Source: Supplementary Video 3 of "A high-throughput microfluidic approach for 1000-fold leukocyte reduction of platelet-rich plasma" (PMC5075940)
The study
The authors design PDMS microfluidic devices meant to separate leukocytes from platelets by size in undiluted human platelet-rich plasma. A centre channel is flanked by two side channels, separated from it by rows of pill-shaped posts; at each 16 µm gap between posts a small fraction of fluid is drawn sideways.

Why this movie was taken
It tests one design, RS-7 (reduced shear, nominal critical diameter 7 µm), at different driving pressures; a companion movie shows the original design. The view is the final leg of the device: centre channel in the middle, a row of posts on each side, then the wide side channels. Leukocytes are stained with the green fluorescent nucleic acid dye SYTO-16 and appear bright in greyscale; platelets are unlabelled. Input was 2.5×10³ leukocytes/µL. Driving pressure is 6.25 PSI at first and is raised to 12.5 PSI at 10 s of video. Text appears at times in the black right-hand area. No clock or scale bar is visible; frame interval is not stated.

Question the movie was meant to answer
Does raising the driving pressure affect where leukocytes travel in the device, and how many pass through the gaps into the side channels?

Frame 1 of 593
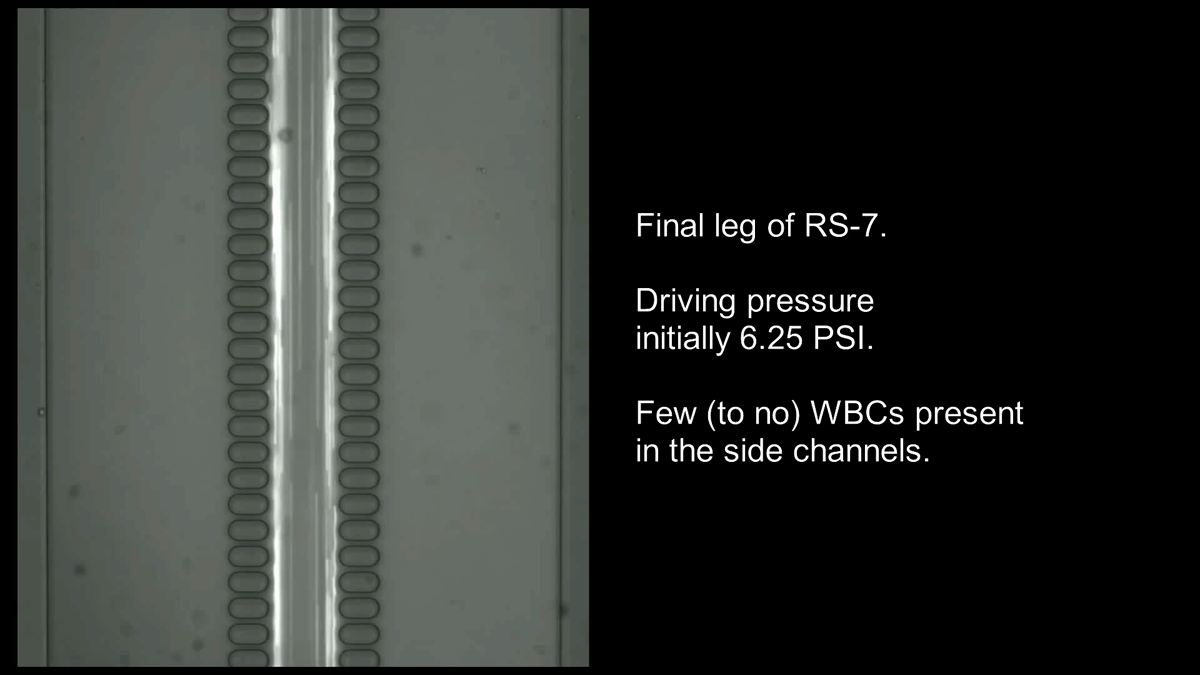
Human leukocytes are being carried along the centre channel, held there by their size while fluid leaks away between the posts. The 16 µm gaps are wider than most blood leukocytes, so this is not a sieve. Each gap draws off only a thin layer of fluid next to the posts. A platelet, about 2–3 µm across, can ride within that layer and leave, whereas a leukocyte larger than roughly 7 µm has its centre beyond it, so it is nudged back and stays. Repeated at many gaps, this should drain plasma and platelets sideways and concentrate leukocytes against the post rows.

At 6.25 PSI the leukocytes fit that picture: their SYTO-16-stained nucleic acid forms two dense bands hugging the posts, with only sparse tracks between them. The cells appear as streaks because they move during each exposure. No clear bright track crosses a gap or runs in either side channel, matching the caption's "few (to no) WBCs". Unlabelled platelets cannot be followed, so their exit is inferred.

Doubling the pressure will test whether retention holds. Leukocytes are soft, and stronger shear could deform them enough to act smaller and slip through; small lymphocytes, close to the critical size, are probably most at risk.

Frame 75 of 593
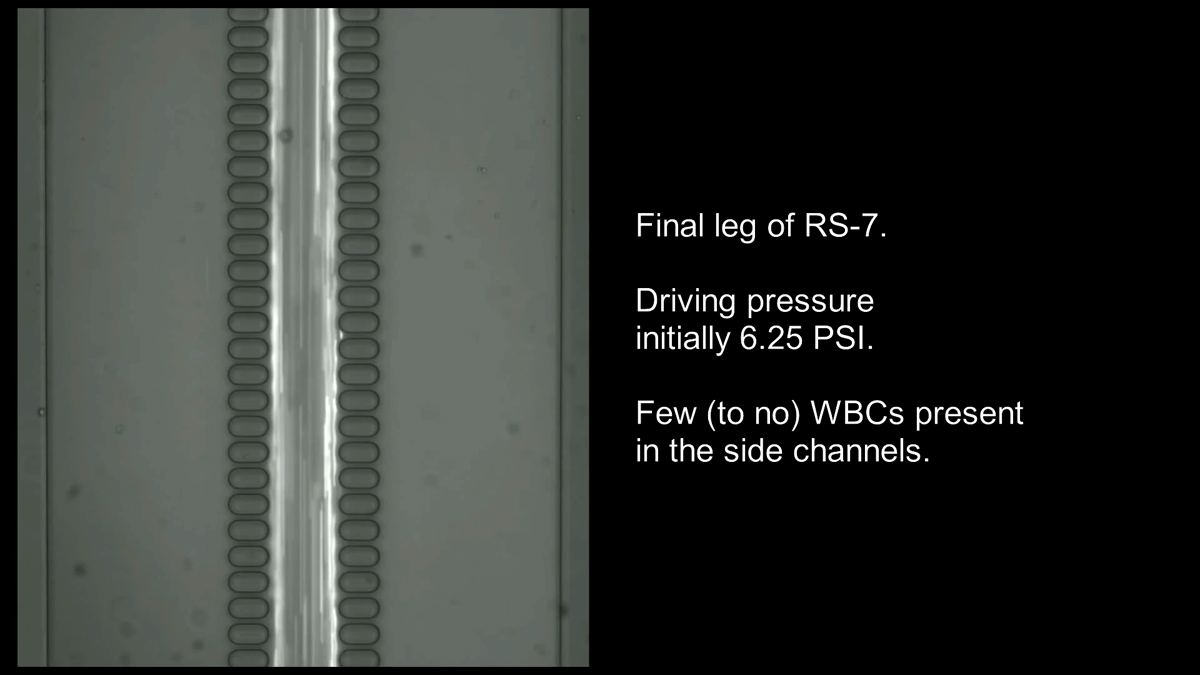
The leukocytes are still almost all being held in the centre channel at 6.25 PSI, and their paths now show how. Those nearest the posts leave scalloped streaks with a ripple that roughly follows the post spacing, clearest along one row. Each cell is probably drawn slightly toward a gap with the departing fluid, then pushed back by the next post because its centre lies outside the layer being removed. Leukocytes farther in leave straight streaks, as expected where the sideways pull is weak.

The slowest stained object, probably a leukocyte, creeps along one post row. It enters this view at about frame 52 and moves downstream by about half a post per frame, so the spot now at a gap mouth and the similar one seen shortly before farther upstream are the same object. Another crept along the opposite row during the first 46 frames. Both pass gap after gap without going through, probably because they touch the posts, where fluid is slow. A very faint streak runs along one side channel around frame 68, perhaps a single stained cell that escaped upstream. Leakage is therefore rare, giving a baseline for the higher pressure.

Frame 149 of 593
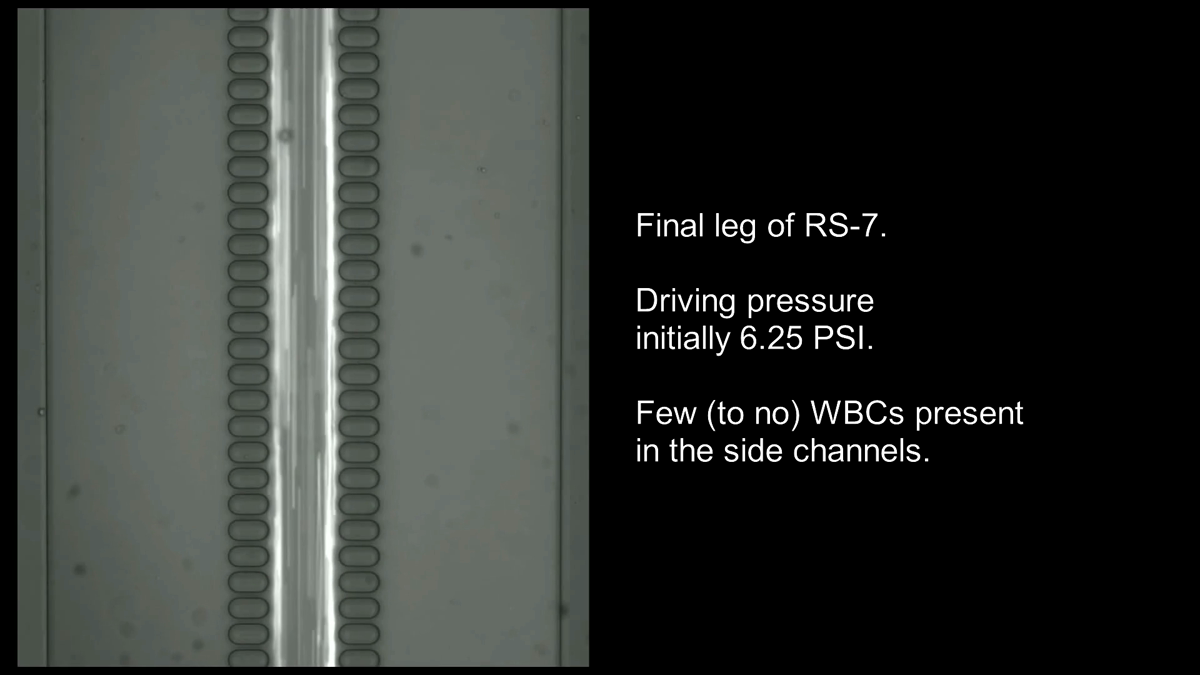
The leukocytes remain confined to the centre channel at 6.25 PSI, with no abrupt change in their paths. Both dense bands still hug the posts, and no clear track runs in a side channel. The cell supply is uneven: around frame 124 several parallel streaks filled much of one half of the channel in the upstream part of the view, then the pattern returned to two bands with sparse tracks between. This was probably a cluster of leukocytes passing through, and retention held despite the temporary crowding.

The slow object at the gap mouths was neither lodged nor drawn out: it crept on past one gap after another, still on the centre-channel side, and left the downstream end of the view at about frame 103. Contact with the posts therefore did not make it escape. No stained cells build up on the posts, which argues against substantial leukocyte adhesion narrowing the gaps. Unlabelled platelet deposits would be harder to detect. The low-pressure baseline therefore looks steady.

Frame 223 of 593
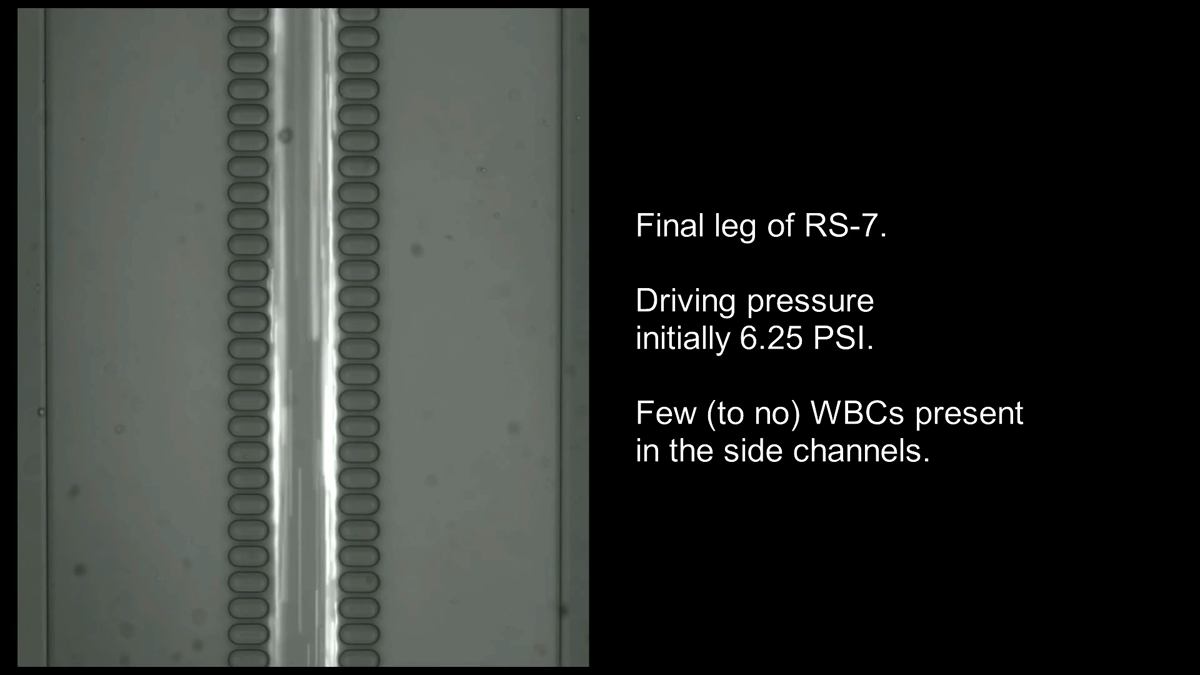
The leukocytes are still mostly held in the centre channel at 6.25 PSI, but a few stained cells have already escaped. A broad, faint streak travels the length of one side channel in frames 161 to 164, and another follows almost the same lane in frames 201 to 205, each advancing about four to seven posts or more per frame close to the posts. They are probably out-of-focus leukocytes. Both enter from the upstream end, so they left the centre channel before this view; no cell is seen crossing a gap here. That fits the caption's "few (to no) WBCs" better than perfect retention. Small lymphocytes near the critical size are plausible escapees, but the cell type is unknown.

The main stream stays uneven: around frame 198 it thins over part of its length, by frame 211 both bands are dense again. Beneath these swings the heavier load has moved slowly from one post row to the other since the start, which probably reflects how cells are delivered from upstream. The edge of the denser band still ripples beside the posts. Several inner streaks end abruptly mid-channel, probably where a cell was when an exposure began or ended. If exposure time stays fixed, longer streaks would be an independent sign of faster flow after the pressure rises.

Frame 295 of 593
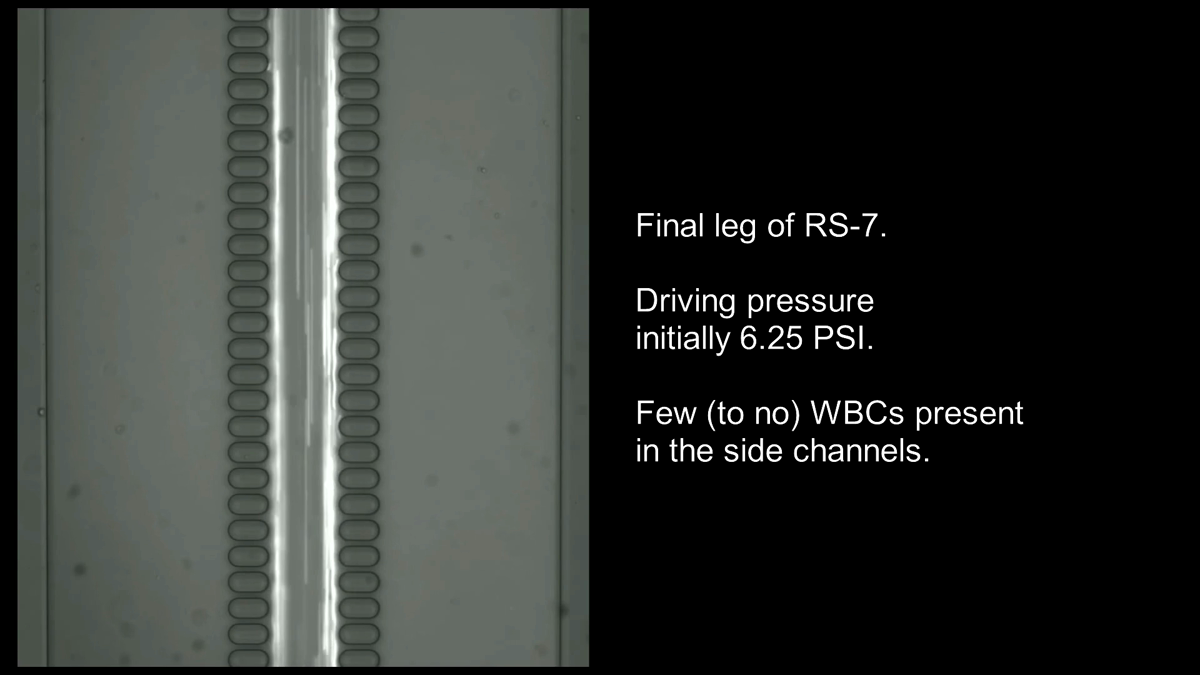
One escaped leukocyte gives the clearest leak so far at 6.25 PSI: a sharp, bright SYTO-16 streak runs the full length of a side channel, just outside the posts, in frames 237 to 241. It enters from upstream and advances about five to seven posts per frame, so it had already passed a gap before reaching this view. A fainter streak used nearly the same lane in frames 224 to 226. Such passages are rare beside the dense stream still held in the centre.

A stained object, probably a single cell, also creeps along the post row beside that channel. A compact spot appears at successive gap mouths, advancing four to five posts every 12 frames from about frame 235 to 283, with a faint trace still farther along now. This steady path marks one object. Neighbouring leukocytes smear across many posts in one exposure, so it is far slower. It probably touches or rolls along the posts, where fluid is slow; brief adhesion to plasma proteins adsorbed on PDMS could add drag. It has passed many gaps without being drawn through, so even contact with the posts does not ensure escape. Inner streaks show no convincing lengthening, so there is no sign yet of faster flow.

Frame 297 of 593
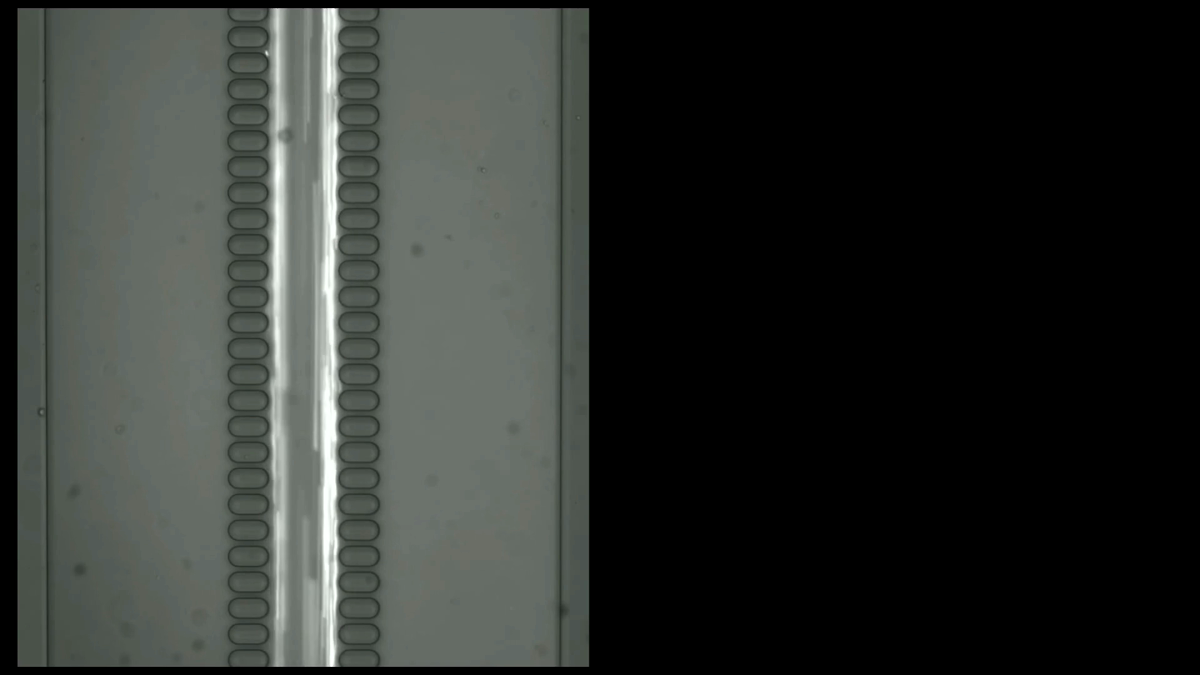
The leukocytes are still retained, and their flow shows no clear change. The caption has gone, but that is not itself evidence that the pressure has risen. Both bands still hug the posts, no clear bright track enters a side channel, and the inner streaks are not convincingly longer. Different streaks now fill the channel because fast cells are replaced from one exposure to the next.

The slow object is clearer than before: the faint mark beside a post is now a compact spot at the adjacent gap mouth, about half a post spacing farther along. That small step roughly matches its earlier average pace, strengthening the case for one creeping cell. Fluid leaving through the gap probably draws it toward the posts while slow near-wall flow carries it on, with or without brief adhesion. It has not been seen to cross the gap, so this is not yet escape.

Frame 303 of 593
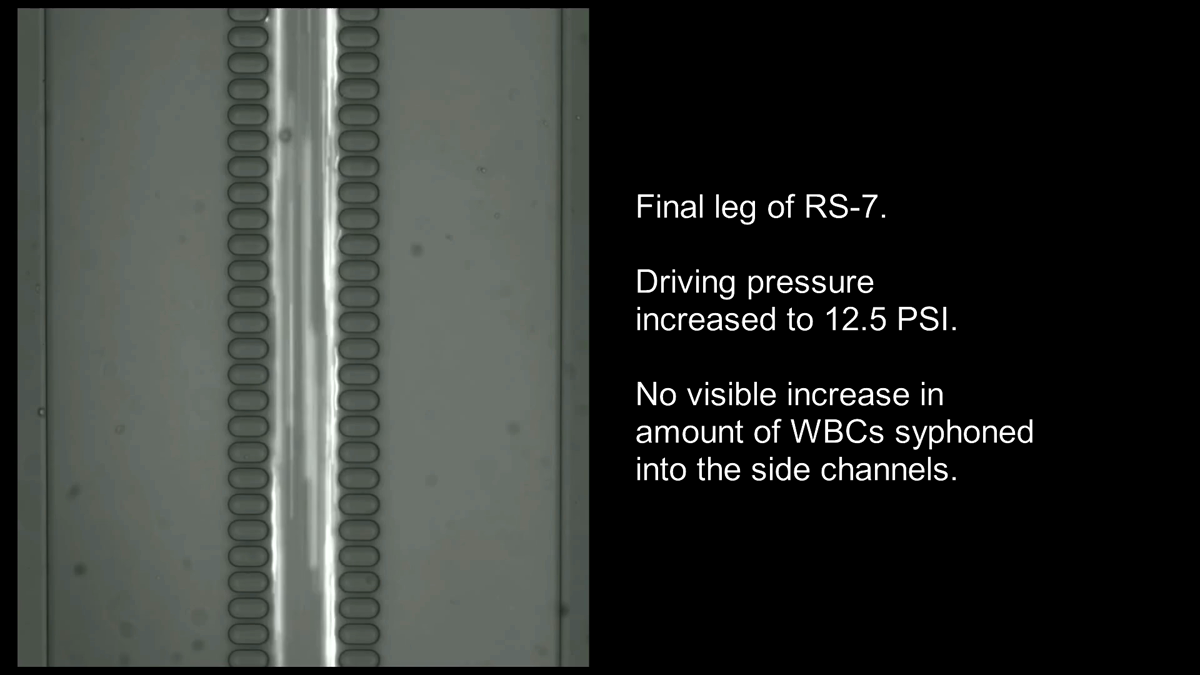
The leukocytes remain in the centre channel as the caption announces the rise to 12.5 PSI, but these few frames do not yet show a flow response. Both dense bands still hug the posts, one still visibly rippled at the gaps, and no clear bright track enters a side channel. Inner streaks vary in length but show no convincing doubling. The PDMS posts and walls have not shifted either, so the higher pressure has probably not yet reached this leg.

The slow object has crept on by a little over one post spacing, if anything more slowly than before, without crossing a gap.

Retention is expected if flow stays laminar and the channel keeps its shape: doubling the pressure should speed the main and sideways flows together, leaving the fraction removed at each gap, and so the critical size, nearly unchanged. Two things could break this. PDMS is elastic, and in a related device its bulging at higher flow changed the flow ratio and lowered leukocyte removal (PMC9376077). Higher shear could also deform the cells. The caption's "no visible increase" is the authors' conclusion, which later frames must test.

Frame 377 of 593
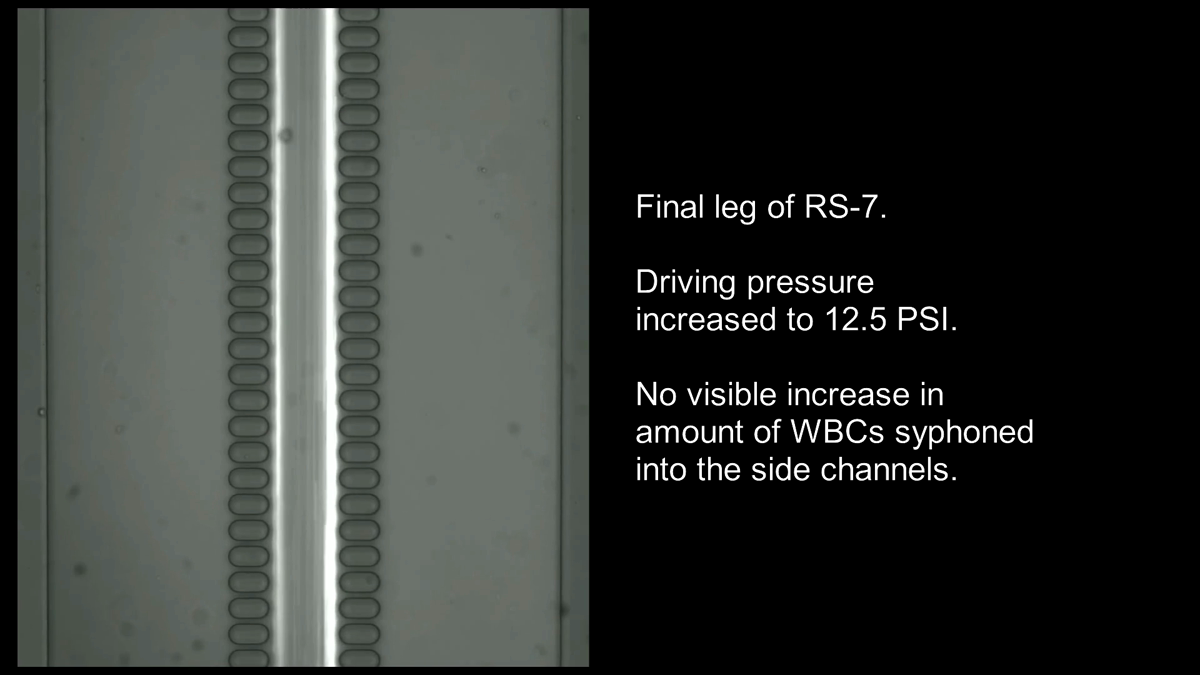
The leukocytes are now travelling much faster, yet they keep the same main paths in the centre channel. Between about frames 315 and 335 the separate streaks gave way to smooth bands and long faint lines, and this has persisted. At higher speed each cell spreads its SYTO-16 signal over a longer path, and more cells pass per exposure. A longer exposure is unlikely, because the PDMS outside the channels did not brighten. The posts and outer walls shifted slightly in the same frames, by a few percent of a post spacing, as expected when pressure strains the elastic PDMS; the side-channel fluid also brightened by about 1%, for reasons the movie cannot tell.

Both bands still hug the posts with a slight ripple, so the balance between sideways pull and post deflection seems largely preserved. Leakage is not zero: very faint, long streaks appear in the side channels around frames 349, 356 and 362, each mainly in one exposure. The one at 356 spans a dozen posts or more, against about four to seven for most low-pressure escapees, which fits a roughly doubled speed. They are probably leukocytes that escaped upstream. The creeping object was not drawn out; it left the downstream end of the view along its post row at about frame 304, before the flow changed.

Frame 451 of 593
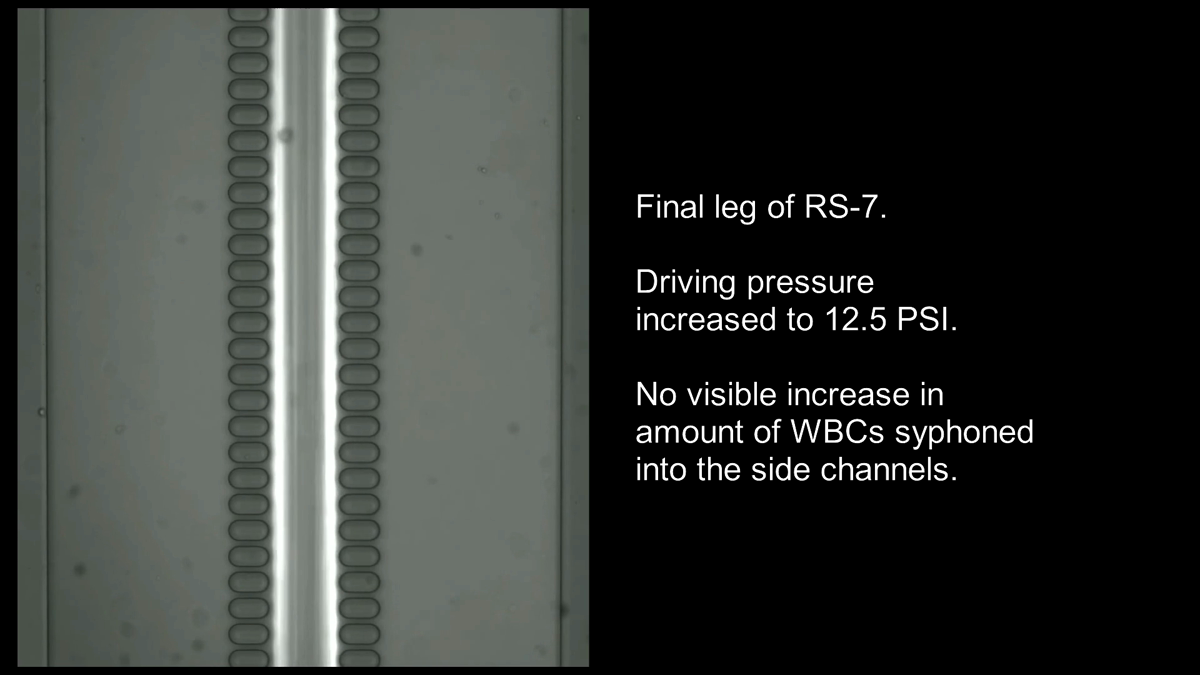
The leukocytes keep to the same main paths at the higher pressure, but the stream beside the posts has become richer. From about frame 380 both bands broaden, first mainly along one row, and the band that was thinner at frame 377 is now as heavy as the other. More leukocytes are probably present per length of channel. A denser batch may have arrived, or the device may be removing more fluid upstream at this pressure and concentrating the cells; the movie cannot separate these. The retained bands still ripple faintly at the gaps.

A few probable leukocytes continue to pass along the side channels as very faint, long streaks, around frames 385, 386 and 414, some well away from the posts and so probably escaped farther upstream. The side-channel fluid is also about 2% brighter than before the pressure rise. It had been brightening slowly earlier, so this could be blurred stained cells, free dye or a slightly deeper channel rather than leakage alone. These signals are tiny beside the centre stream, so retention still dominates. No stained cells visibly collect in the gaps, so there is no sign that sustained shear is driving leukocyte adhesion or clogging.

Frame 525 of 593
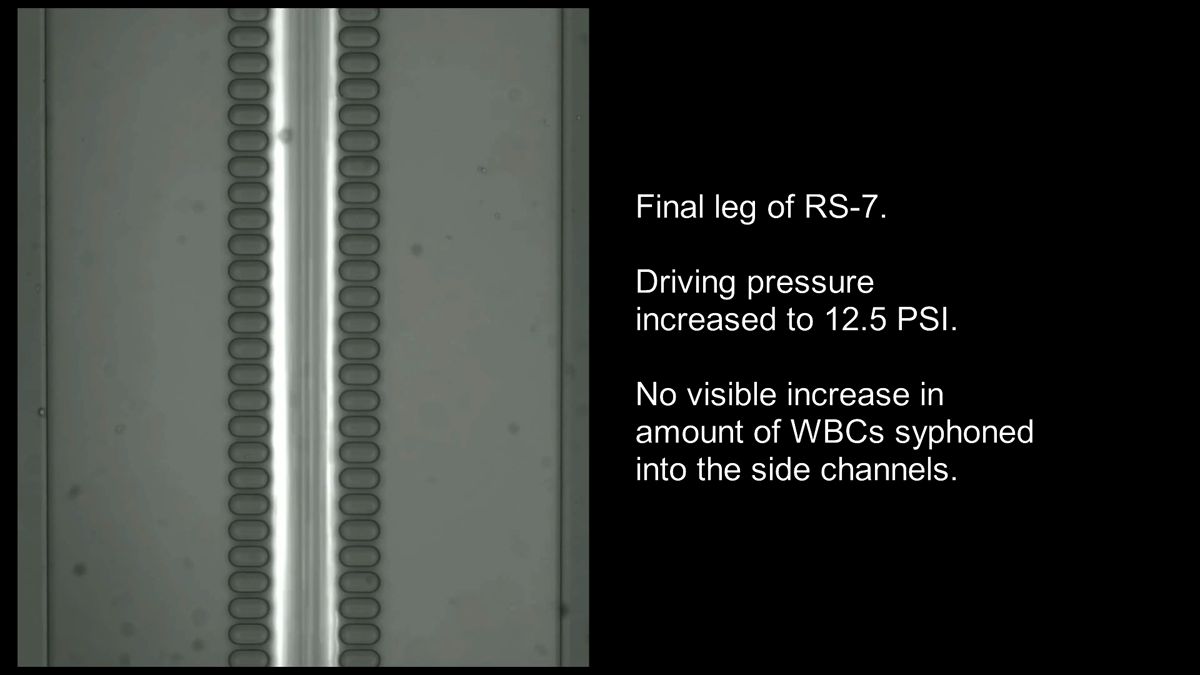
The leukocytes are still mostly retained at 12.5 PSI, and their supply has shifted so that one post row again carries the heavier band. The opposite band thins from about frame 450 to 500 and then stays thin apart from brief fluctuations. Loss through the gaps could thin a band, and faint streaks do appear in the adjacent side channel, beside the outer face of the posts in frames 476 to 477 and farther out at 511. They are far too weak to account for the change, so altered delivery from upstream remains the likelier cause.

The thinner band exposes the retention mechanism at high pressure. Around frame 476 its outer edge bulges toward several successive gaps and returns to the centre channel each time. Leukocytes there are probably still drawn toward each gap and deflected by the next post, so any shear deformation is apparently not enough to make many of them escape. Some do escape: the opposite side channel carries faint, long streaks at frames 493 to 494, 507, 517 and 521. Faster cells leave dimmer streaks and cross the view in one or two exposures, so these brief traces are easy to miss.

